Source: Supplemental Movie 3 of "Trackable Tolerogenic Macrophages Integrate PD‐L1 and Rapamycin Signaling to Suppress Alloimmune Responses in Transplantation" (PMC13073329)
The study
The authors modify mouse RAW264.7 macrophages with IFN-γ (to induce PD-L1) and an azide sugar (a surface tag for tracking), then let them take up PLGA nanoparticles carrying rapamycin. They test these cells in culture and in mice with skin grafts.

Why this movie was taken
The paper does not describe this movie individually. It most likely belongs to the live imaging of nanoparticle-loaded macrophages with and without LPS, a bacterial product used to mimic inflammation. The frames are labelled "LPS stimulation". It is a single greyscale transmitted-light view with no fluorescent marker visible, although related experiments used DiI-labelled nanoparticles. The red circle was added by the authors around a group of cells. The exact cell preparation, LPS dose and frame interval are not stated for this movie; no clock is printed. Scale bar 20 µm (lower right); the black bar at lower left is marked 29.2 µm. There are 50 frames.

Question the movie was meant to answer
How do the macrophages, and the material in and around them, behave over time under LPS stimulation?

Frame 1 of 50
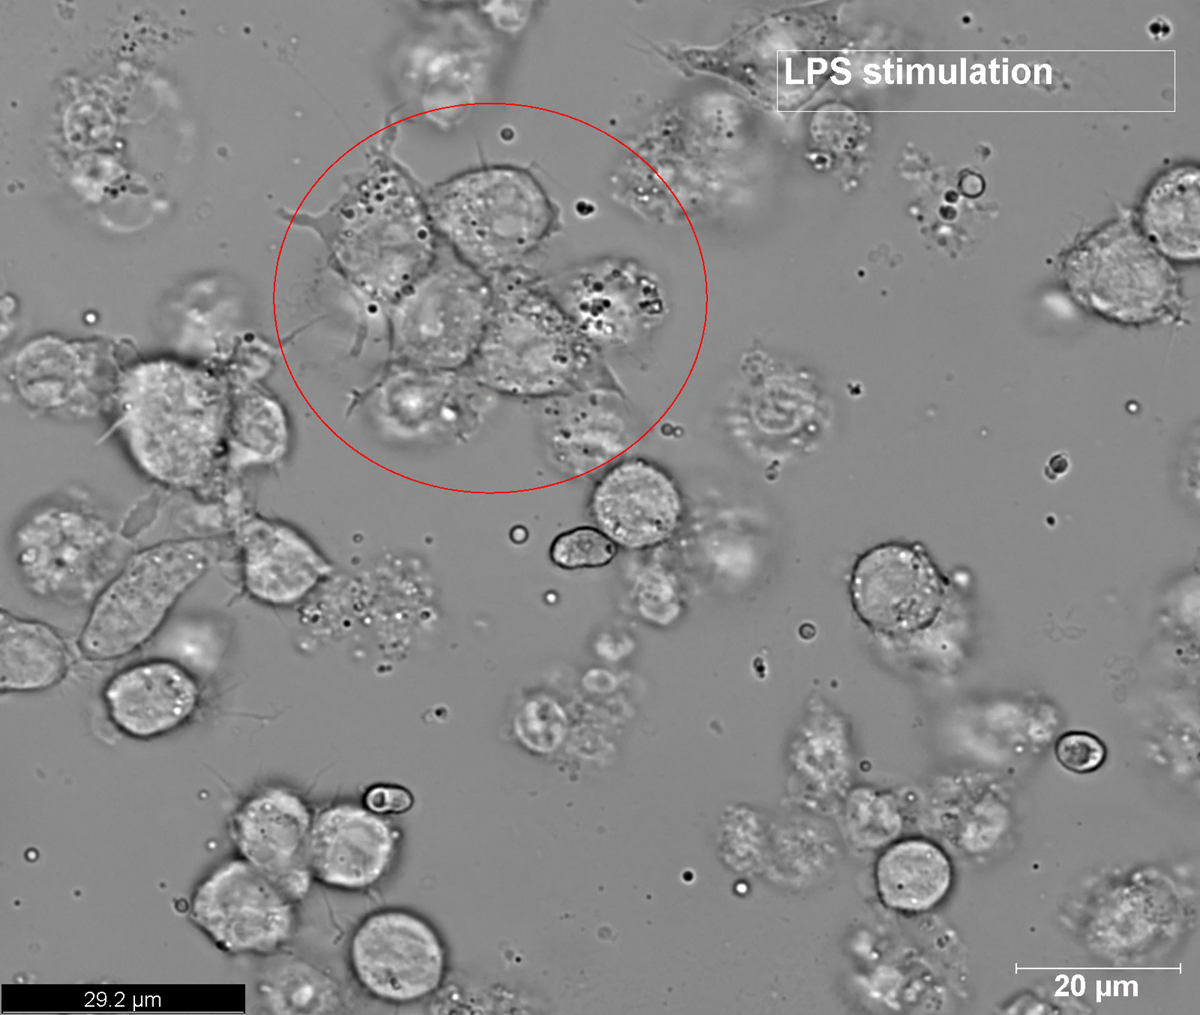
RAW264.7 macrophages take up particles by phagocytosis and endocytosis, then route them through endosomes to lysosomes. These cells were probably given PLGA nanoparticles carrying rapamycin, though this movie's exact preparation is not stated. In other work, LPS acts through TLR4 and NF-κB to drive cytokine release, spreading and vacuolation, and strong stimulation can kill macrophages. The movie can therefore test whether the cells keep, move or lose their internal material, and whether they survive.

The population is already mixed. Many macrophages are round, about 10–12 µm across, with intact edges, and several extend thin filopodia or retraction fibres. One is elongated, and a neighbour tapers to a point against a patch of loose granules. The circled cells press together, and two hold clusters of dark, round inclusions. In the companion fluorescence movie of this same field, roughly half of these inclusions carry the dye signal, probably DiI, so they include clumped nanoparticle cargo as well as unlabelled vesicles or lipid droplets. Small, sharply bounded oval bodies, about 5–7 µm long, glow there far more strongly than any macrophage, so they are probably large polymer–dye clumps; yeast or shrunken cells that bind dye are less likely. Elsewhere, granular patches without a clear boundary look like remains of dead cells, although some blurred ones may simply lie out of focus. The untreated companion field holds few such patches, but it is one denser field and the LPS timing is unknown, so this damage cannot yet be attributed to LPS.

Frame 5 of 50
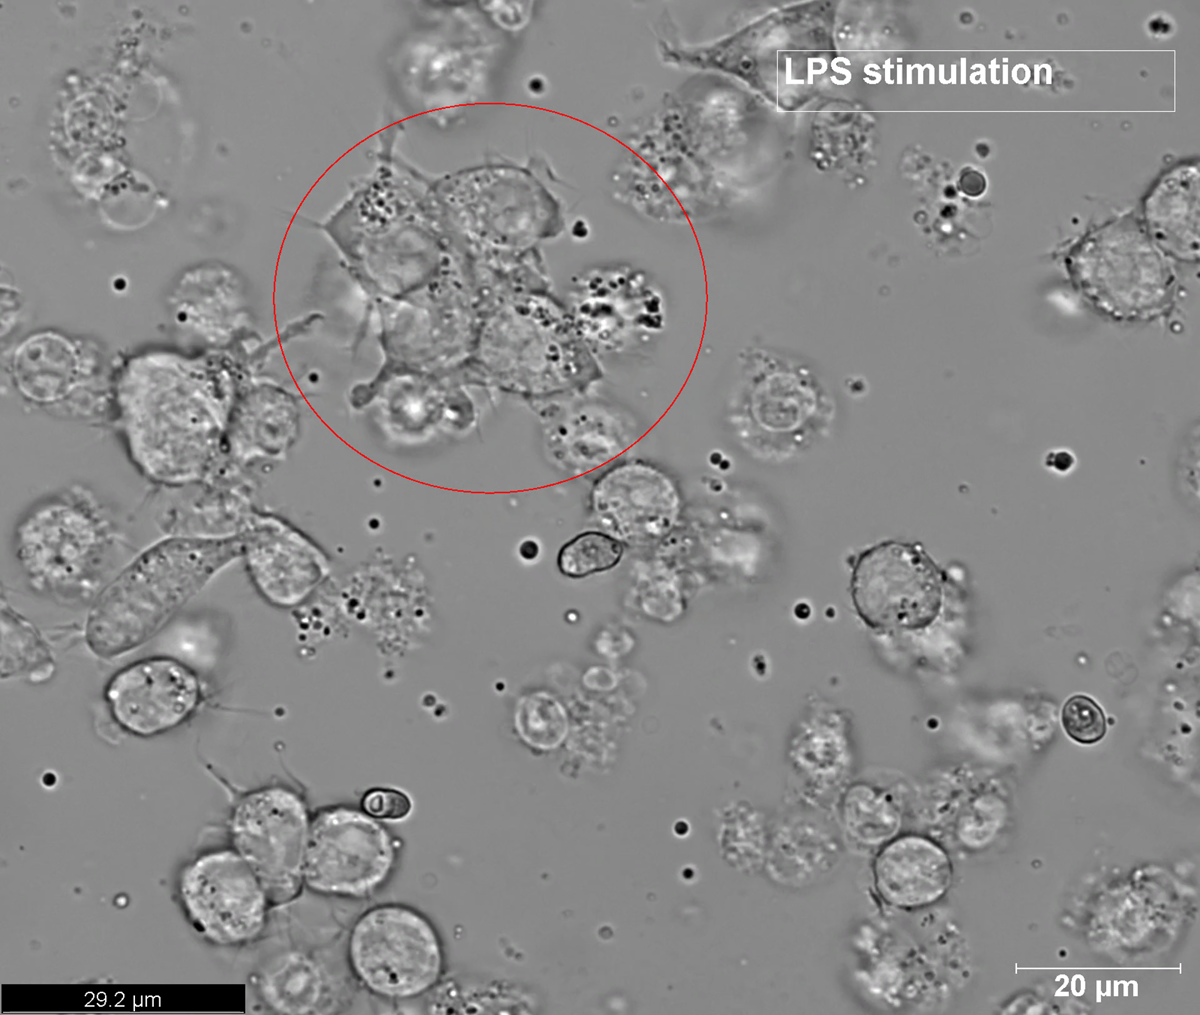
The intact macrophages are actively remodelling their edges and contacts, which needs working actin and adhesion. In the circled group, the upper-left cell flattens and becomes angular, and its dark inclusions tighten into a cap on its outer side, leaving the probable nuclear region clear; others lie along the border with its neighbour. The cap carries most of this cell's dye signal in the companion fluorescence movie, so it holds probable nanoparticle cargo. Microtubule motors could gather vesicles this way, but flattening alone might also push them aside. The cell below swells the tip of its thin process into a small club, while a macrophage outside the circle sends a longer, thicker process toward the group. There a large macrophage and a smaller one stay pressed together, with dye-bearing granules along their seam. In the trio near the bottom, one cell rounds and partly loosens from its partners as another elongates between them.

The inclusion-rich body at the group's right keeps its dye-bearing material. It looks darker, but free droplets darken too, so a focus shift probably explains much of this rather than new uptake. Granular remains stay largely in place, and no intact cell visibly bursts. Cells in the untreated companion movie also reshape from frame to frame, so this motility cannot be credited to LPS.

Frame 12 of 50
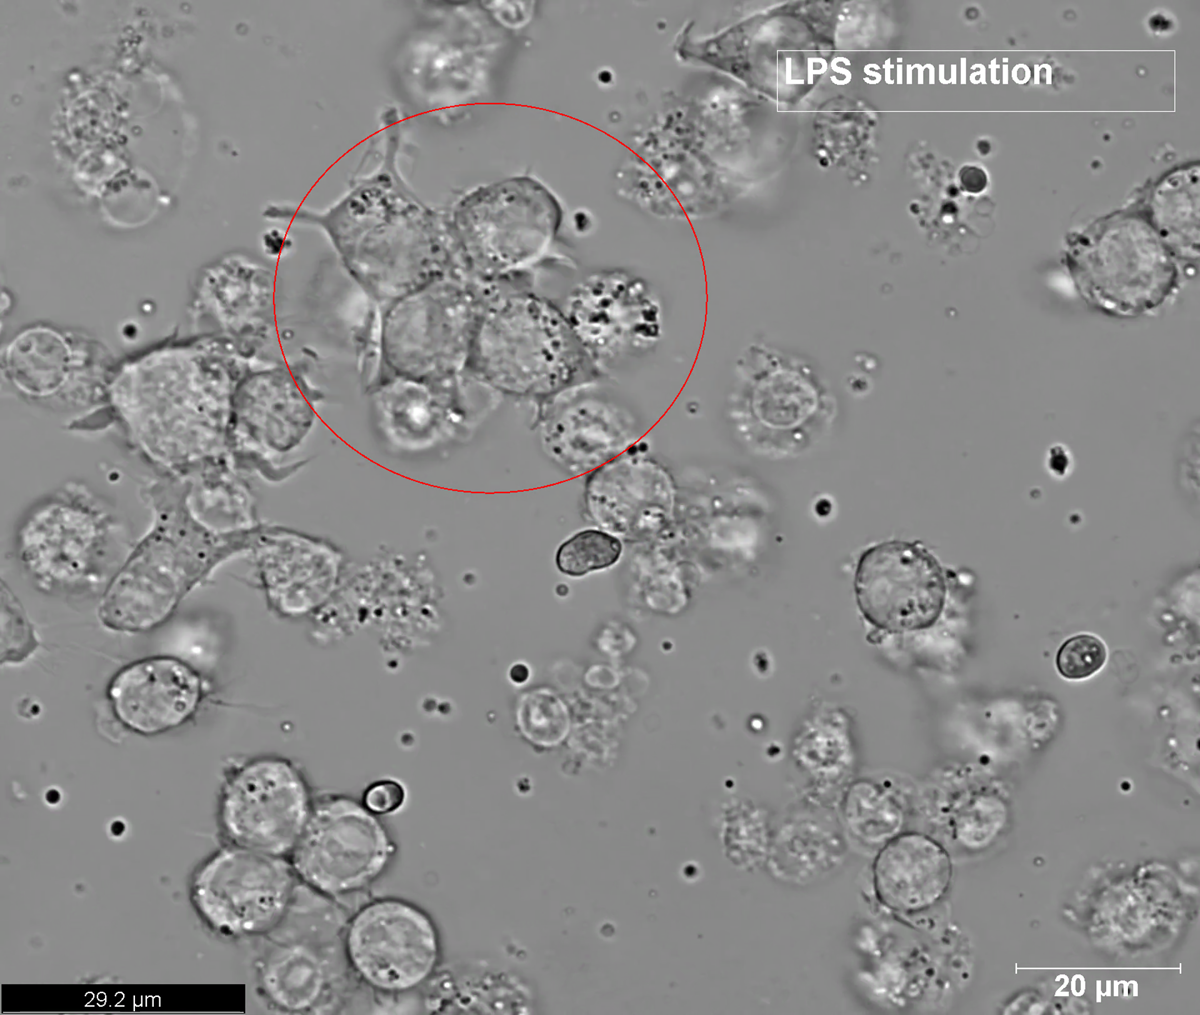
The macrophages keep cycling between spreading and retracting, and neighbours do so out of step, so local actin, contraction and adhesion probably govern each cell more than a shared LPS wave. In the circle, the upper-right cell stays spread and angular, then abruptly rounds up, leaving thin retraction fibres. The lower-left cell has withdrawn its club-tipped process. Just outside, the thick process reaching toward the group withdraws. The large macrophage there pushes out a flap on its far side, while the smaller macrophage pressed against it extends flaps of its own toward the group, probably ruffles; a distinct border still separates the two.

The upper-left cell lengthens a thin process, and a drifting dark clump comes to rest beside it. This may be capture by adhesion, but the clump remains outside, so uptake is not shown. This cell's inclusion cap stays where it was, at the base of its top process; the dye signal there remains within a patch about 2 µm in radius, so the cargo is held in place while the edge moves. Below, the elongated cell's partner presses against the granular remains without visibly engulfing them. The trio rounds into a compact cluster. The inclusion-rich body persists, and no intact cell visibly lyses.

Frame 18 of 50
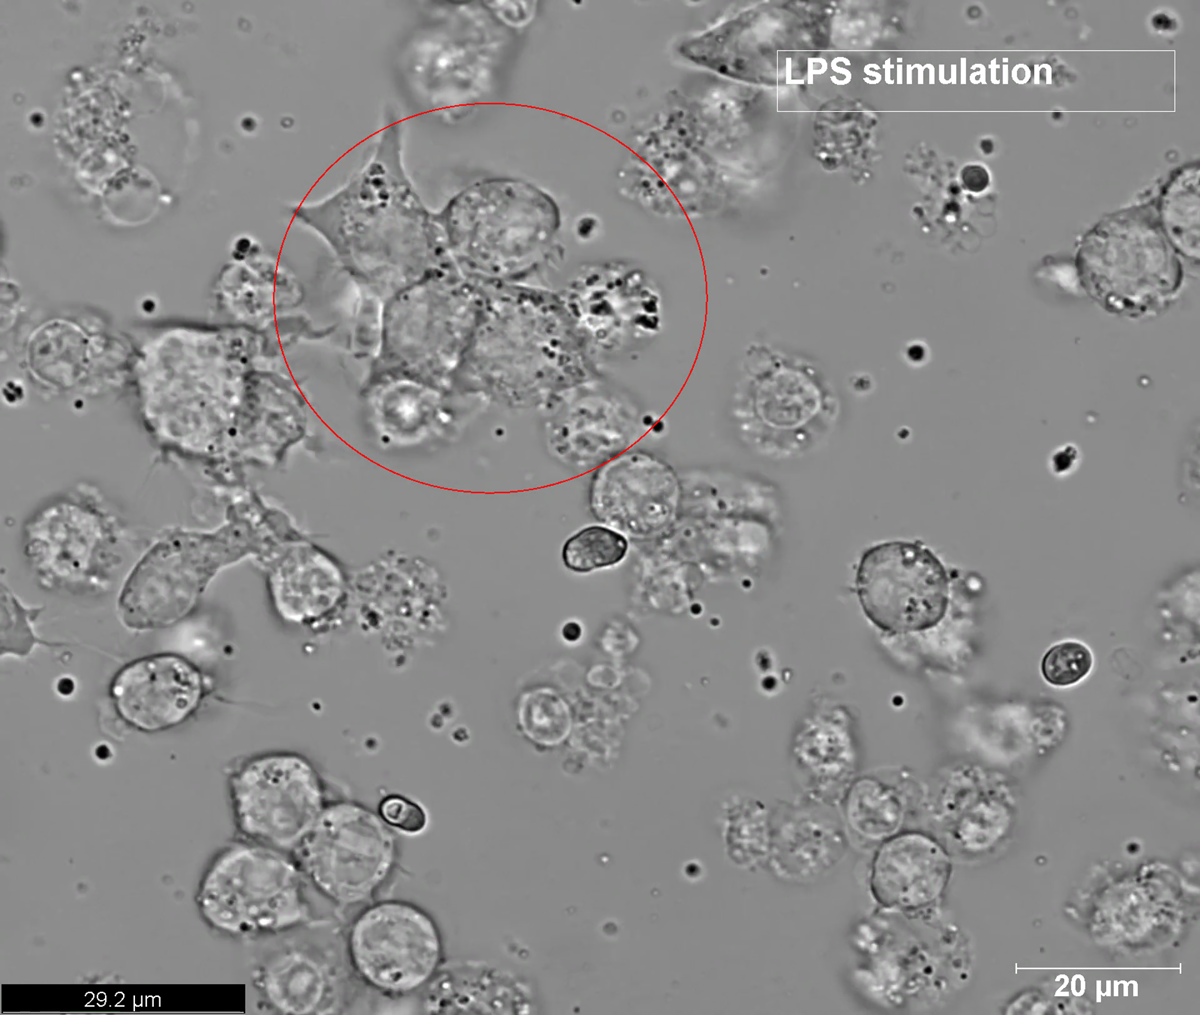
The macrophages keep exchanging spread and rounded states, while the cargo cap of the circled upper-left cell stays put. This cell pulls in its thin side process after its tip briefly swells, and the process at its top widens into a taut, triangular sheet. Its dark, dye-bearing inclusions remain packed at the base of that sheet, so the cap outlasts these edge changes; anchoring by motors and confinement by cell shape both remain possible. The lower-right cell flattens, rounds and flattens again, keeping its inclusions.

The dark clump leaves the upper-left cell and settles against a small granular cell outside the circle, so the earlier possible capture was not lasting adhesion. The large macrophage and its smaller companion both draw in their flaps and press more closely together along a still visible border. Below them, the elongated cell's bridge becomes narrow and granular. Its partner rounds up beside the remains and now holds some of their dark beads against its lower edge; this is contact, not shown uptake.

One small oval body turns from a round to a two-lobed profile within a frame or two, too fast for growth, so it is probably tumbling. No intact macrophage visibly lyses.

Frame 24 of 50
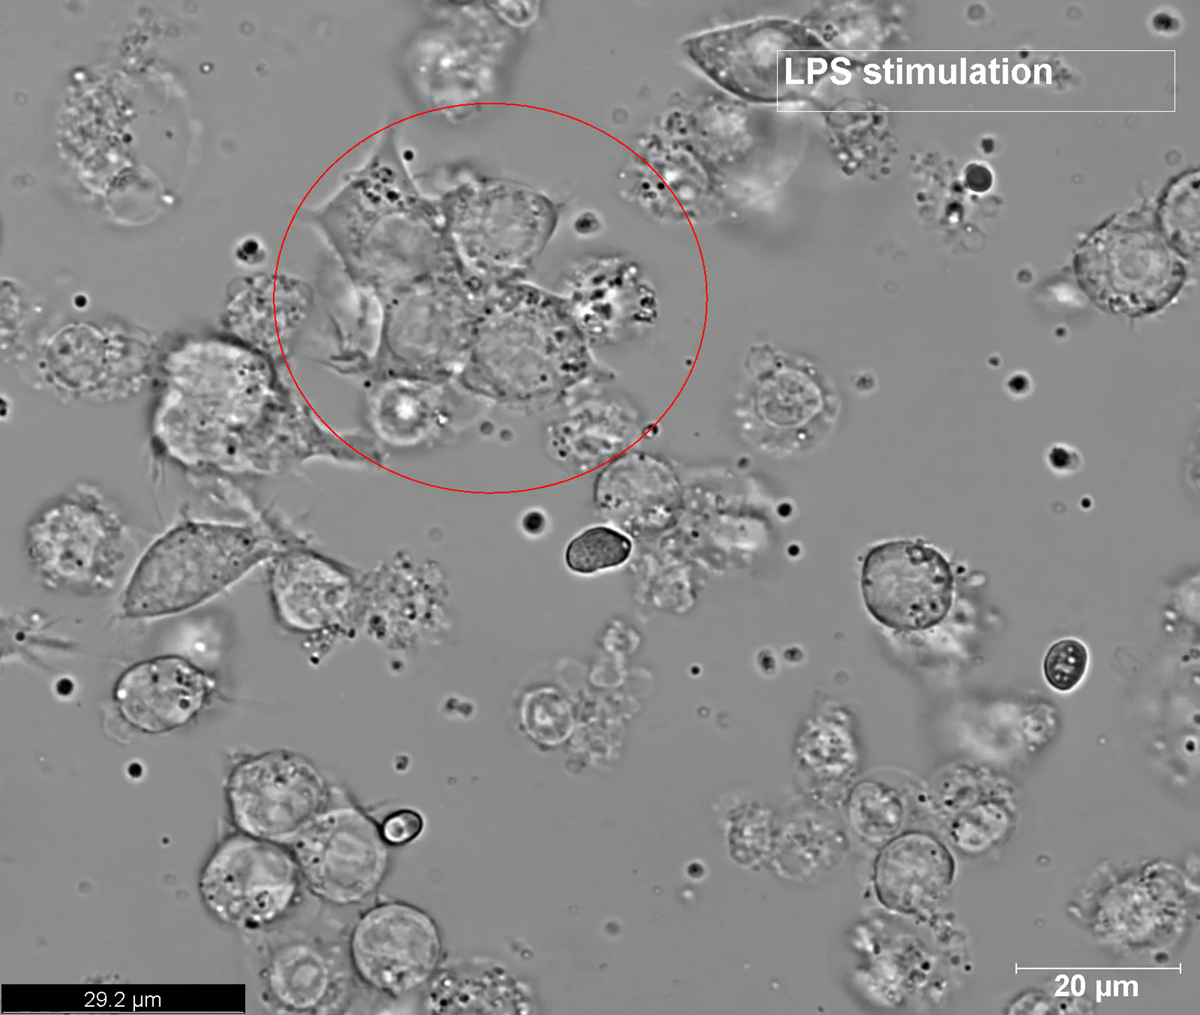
The smaller macrophage beside the circled group polarises, while the border between it and its large companion starts to disappear. The smaller cell, darker and more granular, pushes a tapered process along the group's lower side over several frames. The large cell spreads around its inner face, and the dark line that separated them breaks into patches. The large cell's far edge moves in by about 2 µm, leaving fine fibres behind. Actin-driven protrusion at the front and contraction at the rear probably power this. Engulfment, membrane fusion or one cell sliding over the other could each blur the border. A dye-bearing droplet that lay at their lower seam stays with them. A thin strand briefly linking the pair to the group disappears.

Below, the bent elongated cell straightens into a spindle, as if under tension between its attached ends. Its partner becomes angular and still only touches the granular remains and the beads at its edge. In the circle, the upper-left cell draws in its side corner but keeps its inclusion cap, while the lower-right cell rounds and its inclusions lie mostly around a clearer, probably nuclear, centre.

A trio cell now appears joined by a thin strand to a small oval body, which has turned end-on; this suggests tethering, not uptake. No intact macrophage visibly lyses.

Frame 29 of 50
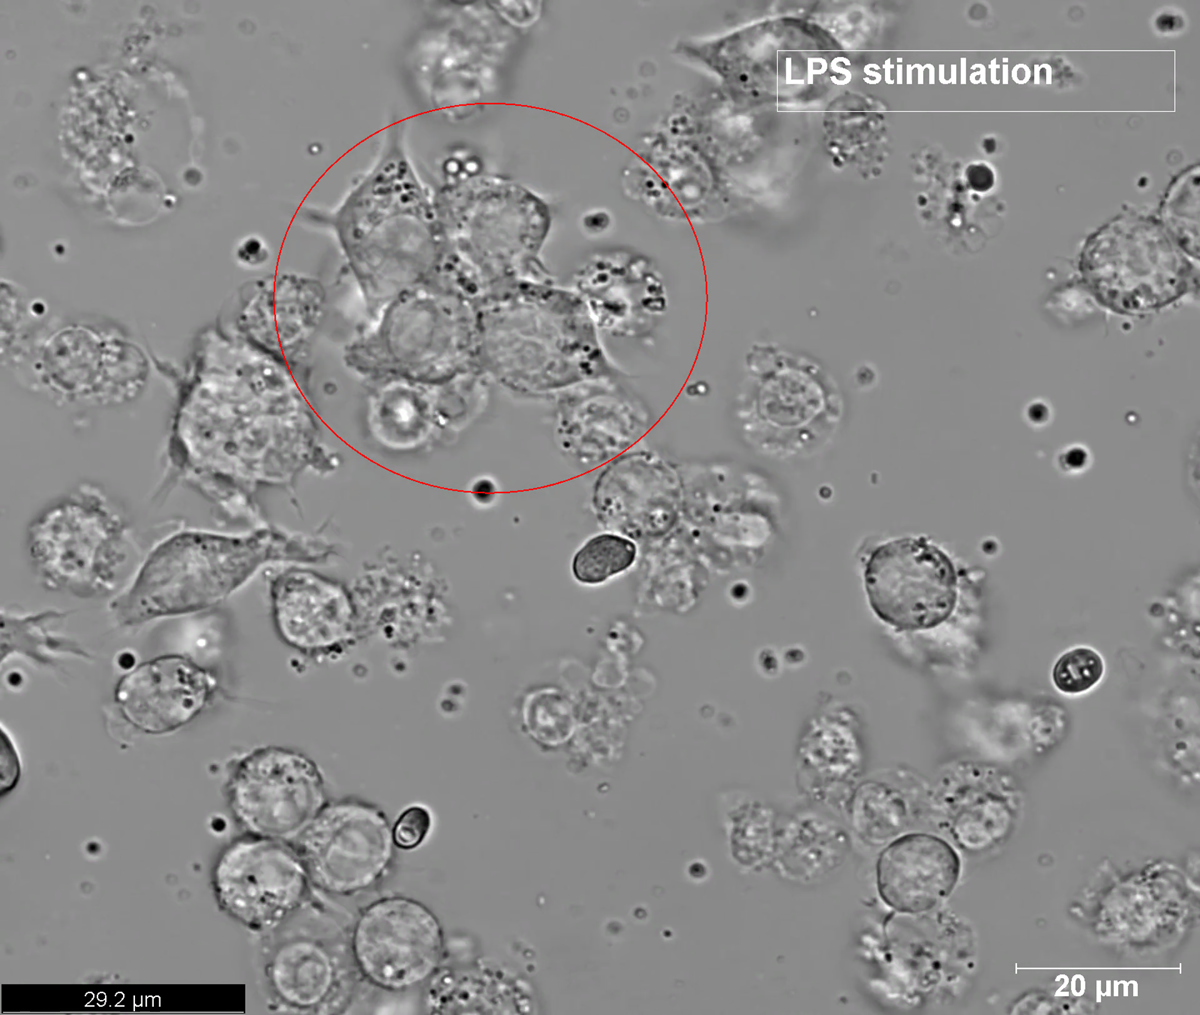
The large macrophage and its smaller companion come to look like a single cell. Over the first few frames the tapered process withdraws from beneath the circled group to a stub, probably as its adhesion failed under tension. The border between the two bodies then disappears; one frame before the end only a rounded outline about 7 µm wide remains at the corner where the smaller cell lay. The far edge moves in another 2–3 µm while the edge facing the group hardly shifts, so this is compaction of the pair more than travel. Macrophages can fuse with each other (PMC9035892), but engulfment or overlap would look similar without a membrane or nuclear marker. The seam droplet stays inside the shared outline.

The elongated cell breaks most of its link to its partner and extends a frayed process past it; the partner rounds up, still without engulfing the remains. In the circle, the lower-left cell's folded side sheet flattens into a blunt granular extension, while the lower-right cell becomes angular and its inclusions collect at its upper edge and outer corner. The upper-left cell narrows but keeps its cap. A small group of bright, dye-bearing droplets comes into focus against the upper-right cell, where a blurred patch lay before, so these droplets probably settled there rather than being secreted.

The trio's strand to the oval body is no longer visible, and the body pivots beside the cell, so any tether was loose. No intact macrophage visibly lyses.

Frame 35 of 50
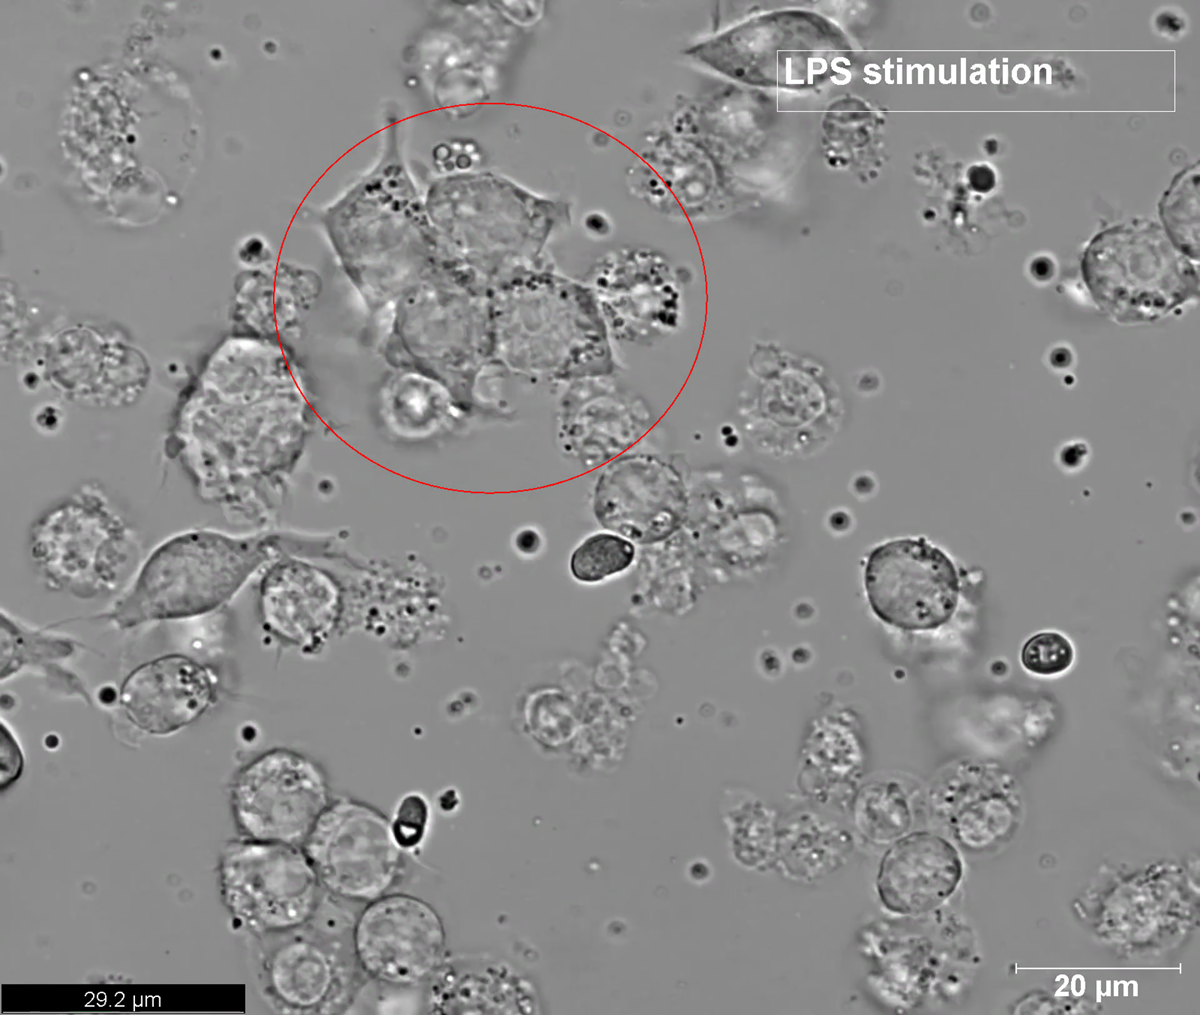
The circled macrophages renew their protrusions while keeping their mutual contacts and inclusions. The upper-left cell quickly rebuilds the side corner it had withdrawn, and its inclusion cap stays at the base of its top process. Its upper-right neighbour changes from rounded to angular, ending with a pointed outer corner, probably pulled taut between new actin-driven adhesions; the droplet cluster stays against its edge, outside. The lower-left cell first draws in its side extension and rounds, then pushes an extension down toward the bright round body. The lower-right cell's inclusions spread along its upper edge while others remain at its outer corner, so they redistribute rather than empty out.

The joined macrophage outside the circle loses most of its fringe and rounds up within a frame or two, probably by cortical contraction, then lengthens again by the last frame. It now has one smooth outline of about 200 µm² and no internal border. That is more than the large cell alone covered before (about 165 µm²) and close to the pair together (about 240 µm²), so the smaller cell seems incorporated or hidden, not lost. The elongated cell's frayed process thins and reaches over the granular remains without visible engulfment.

A free droplet about 2 µm across, dye-bearing, drifts past the group uncaptured. No intact macrophage visibly lyses.

